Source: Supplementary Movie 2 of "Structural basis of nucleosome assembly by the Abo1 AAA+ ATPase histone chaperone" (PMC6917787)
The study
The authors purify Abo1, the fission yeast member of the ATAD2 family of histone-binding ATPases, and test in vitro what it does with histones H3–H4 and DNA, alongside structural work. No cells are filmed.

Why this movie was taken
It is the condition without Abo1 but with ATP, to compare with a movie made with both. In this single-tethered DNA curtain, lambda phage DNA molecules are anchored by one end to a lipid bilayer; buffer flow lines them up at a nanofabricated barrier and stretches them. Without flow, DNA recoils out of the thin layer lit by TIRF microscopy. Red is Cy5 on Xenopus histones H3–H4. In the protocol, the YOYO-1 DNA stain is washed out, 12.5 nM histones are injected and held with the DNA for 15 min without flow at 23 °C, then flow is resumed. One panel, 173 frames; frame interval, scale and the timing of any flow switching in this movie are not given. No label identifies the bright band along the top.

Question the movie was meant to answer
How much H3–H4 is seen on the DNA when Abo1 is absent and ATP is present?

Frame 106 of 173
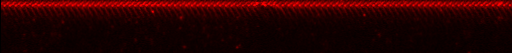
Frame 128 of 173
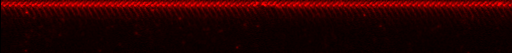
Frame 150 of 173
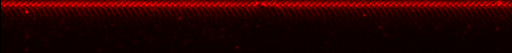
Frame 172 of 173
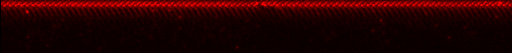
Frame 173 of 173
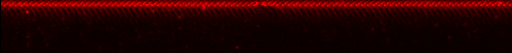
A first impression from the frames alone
One DNA-borne complex moves steadily closer to its tether under flow while another DNA-borne complex barely moves. Seen: the mid-distance spot that came back after the recoils sits well out from the barrier in frames 106-114. It is closer in by 143-150, closer again at 153-168, and closest at 172. By eye that is a loss of about a third or more of its distance, with almost no sideways shift. Over the same frames the outer spot of the near-barrier pair keeps nearly its original distance. Known: weaker flow should shorten all molecules together. Inference: the shortening is local, so it may be compaction or looping of that DNA between tether and spot, a histone complex sliding toward the tether, or temporary sticking to the bilayer. Progressive compaction would mean sparse unaided histones can still alter DNA, which a brightness count misses. The spot is not obvious in frame 173, so a sudden outward jump is possible.

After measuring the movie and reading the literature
Histone spot's inward drift is probably DNA wobble
One fluorescent histone spot riding on a flow-stretched DNA ends up about a quarter closer to its anchor while seven other tracked spots do not, but similar-sized, shorter-lived inward swings occur on other DNAs in the same movie, so ordinary writhing of single-tethered DNA is a likelier cause than histones folding the DNA, though this could not be tested directly.

The mechanism could not be tested: there is no histone-free run, DNA stain, free-end label, frame interval or late flow stop. What follows separates what is seen from what is inferred.

In this control without Abo1, a few Cy5-histone spots still ride on single-tethered DNA. One, three quarters of the way along the barrier, was reported to creep steadily toward its tether while a reference spot stayed put.

The displacement is real, for this one spot. It recoils at 3 of 3 flow stops and returns, so it was on DNA. Its mean row is 32.5 just after the last flow-on, 28.4 through frames 113-147 and 22.8 in 151-172, a late loss of about 24% of its distance. The course is not steady: settling, a flat stretch with 2-pixel fluctuations, then a shift around frames 148-152. It exceeds the spot's own earlier jitter (p<=0.002). Seven of seven other usable spots keep 94-108% of their distance, so a movie-wide fall in flow is not the cause.

Compaction does not follow. Of 35 linked non-static tracks, 12 show an inward move of 5 pixels or more, in nine positions besides this one. Five of the 34 other tracks match its largest fractional move of about 0.43 to within 0.02 or exceed it. Three positions clearly reverse; at x=496 the spot can be followed out to about row 30 and back in. The motions are not synchronous. Inward steps outnumber outward ones by 1.46 to 1, and by 1.40 with the ramps I had noticed left out. Large, slow excursions are described for tethered DNA in shear flow as cyclic dynamics; applying that here is inference.

Three results go against this reading. The spot stays in for about 22 frames, against about 16 for the longest other stay. Its return is not filmed; the last frame is too dim. And only 3 of 35 tracks show a large outward move, although fast jumps break tracks.

Wrapping is unlikely on scale: a tetrasome takes up about 25 nm, so tens would be needed, yet brightness rises only briefly. One large loop, or light sticking to the bilayer, is not excluded.

In Movie 1, bands move in by a median 8% after flow resumes and reset at the next flow-on; Movies 3 and 4 show 1-2%.

The paper does not report this. It analyses the tenth frame of each kymograph, Figs 2 and 7 show stills and bound fractions, and in review the authors say no DNA shortening is observed. I put an ordinary polymer excursion at about 60% and histone looping or compaction at about 13%.

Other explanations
1. Shared flow weakening, ~5% for the late drift. Seen against: 7 of 7 other tracked spots keep ratios 0.94-1.08; column scaling has median 0.99-1.00, though that includes static texture. It probably adds to the first ~8 frames.

2. Histone-driven compaction or looping between tether and spot, ~13%. For: local change, longer-lasting than other excursions, lower jitter, flux 556 in 148-160 versus 283-430 before. Against: flux falls back to 404 in 161-172; wrapping costs ~25 nm per tetrasome, so ~6 px (~1.6 um if a pixel is 0.27 um, inferred from the 60x lens and an assumed 16 um camera pixel) needs tens of tetrasomes. One large loop is not excluded. Untested: needs restained DNA or a labelled end.

3. Partial sticking of DNA or spot to the bilayer, ~10%. For: lower jitter, brighter and sharper spot in 148-160. Against: jitter above stuck spots, still moving inward. Untested: needs a flow stop after frame 150.

4. Histone complex sliding toward the tether, ~5%. It would move against flow drag; no DNA marker tests it.

5. Handover to another spot, or the anchor shifting, ~2%. Track is continuous, x shifts 1.3 px, the neighbour sits ~5 px away.

About 5% is left for causes not listed.

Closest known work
Nearest opened: PMC12377632, single-tethered lambda DNA in shear flow with a quantum dot on the free end. It describes, citing Doyle et al. and Lueth and Shaqfeh, large temporal fluctuations in extension from recirculating chain motion (cyclic dynamics). Same: single-tethered lambda DNA, shear flow, TIRF, one tracked label. Differs: no histones, label at the end. What is left as new: only that one histone-marked DNA shows a longer inward stay than its neighbours. The original Doyle paper was not opened.

PMC4623960 (opened): NAP1-loaded H3.3-H4 tetrasomes shorten DNA by 25 +/- 6 nm each. Differs: chaperone, magnetic tweezers, far smaller change.

PMC7500940 (opened): nucleosomes shorten lambda DNA in a density-dependent manner, and histones can slide when pushed by replication forks. Differs: octamers, egg extract, fork-driven.

PMC8398817 and PMC3457989 (search results only): NAP1-assisted nucleosome assembly shortens DNA.

PMC6917787 (source, opened): no report of drift.

Seven searches found no paper on unaided H3-H4 progressively shortening a curtain DNA.

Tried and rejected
Stage drift, repeated frames and saturation. Spot identity swap. Shared flow decline in the late frames. Stationary AR(1) jitter of the same spot, rejected at p<=0.002; this goes against 'ordinary fluctuation' in its simplest form, and the null omits the ramps seen on other DNAs. Sustained brightening from added histones. Inward bias being due only to the ramps I had picked by eye: rejected, ratio 1.40 without them. Column scaling in Movie 2 is dominated by static texture and given little weight. Some tracks in early bouts (x38, x59, x440) locked onto faint or static features and were not used. The linked-track count still contains barrier-texture tracks and splits some DNAs in two, so 35 is not a count of molecules. On-minus-off haze falls with time, but bleaching makes it unusable as a flow gauge.

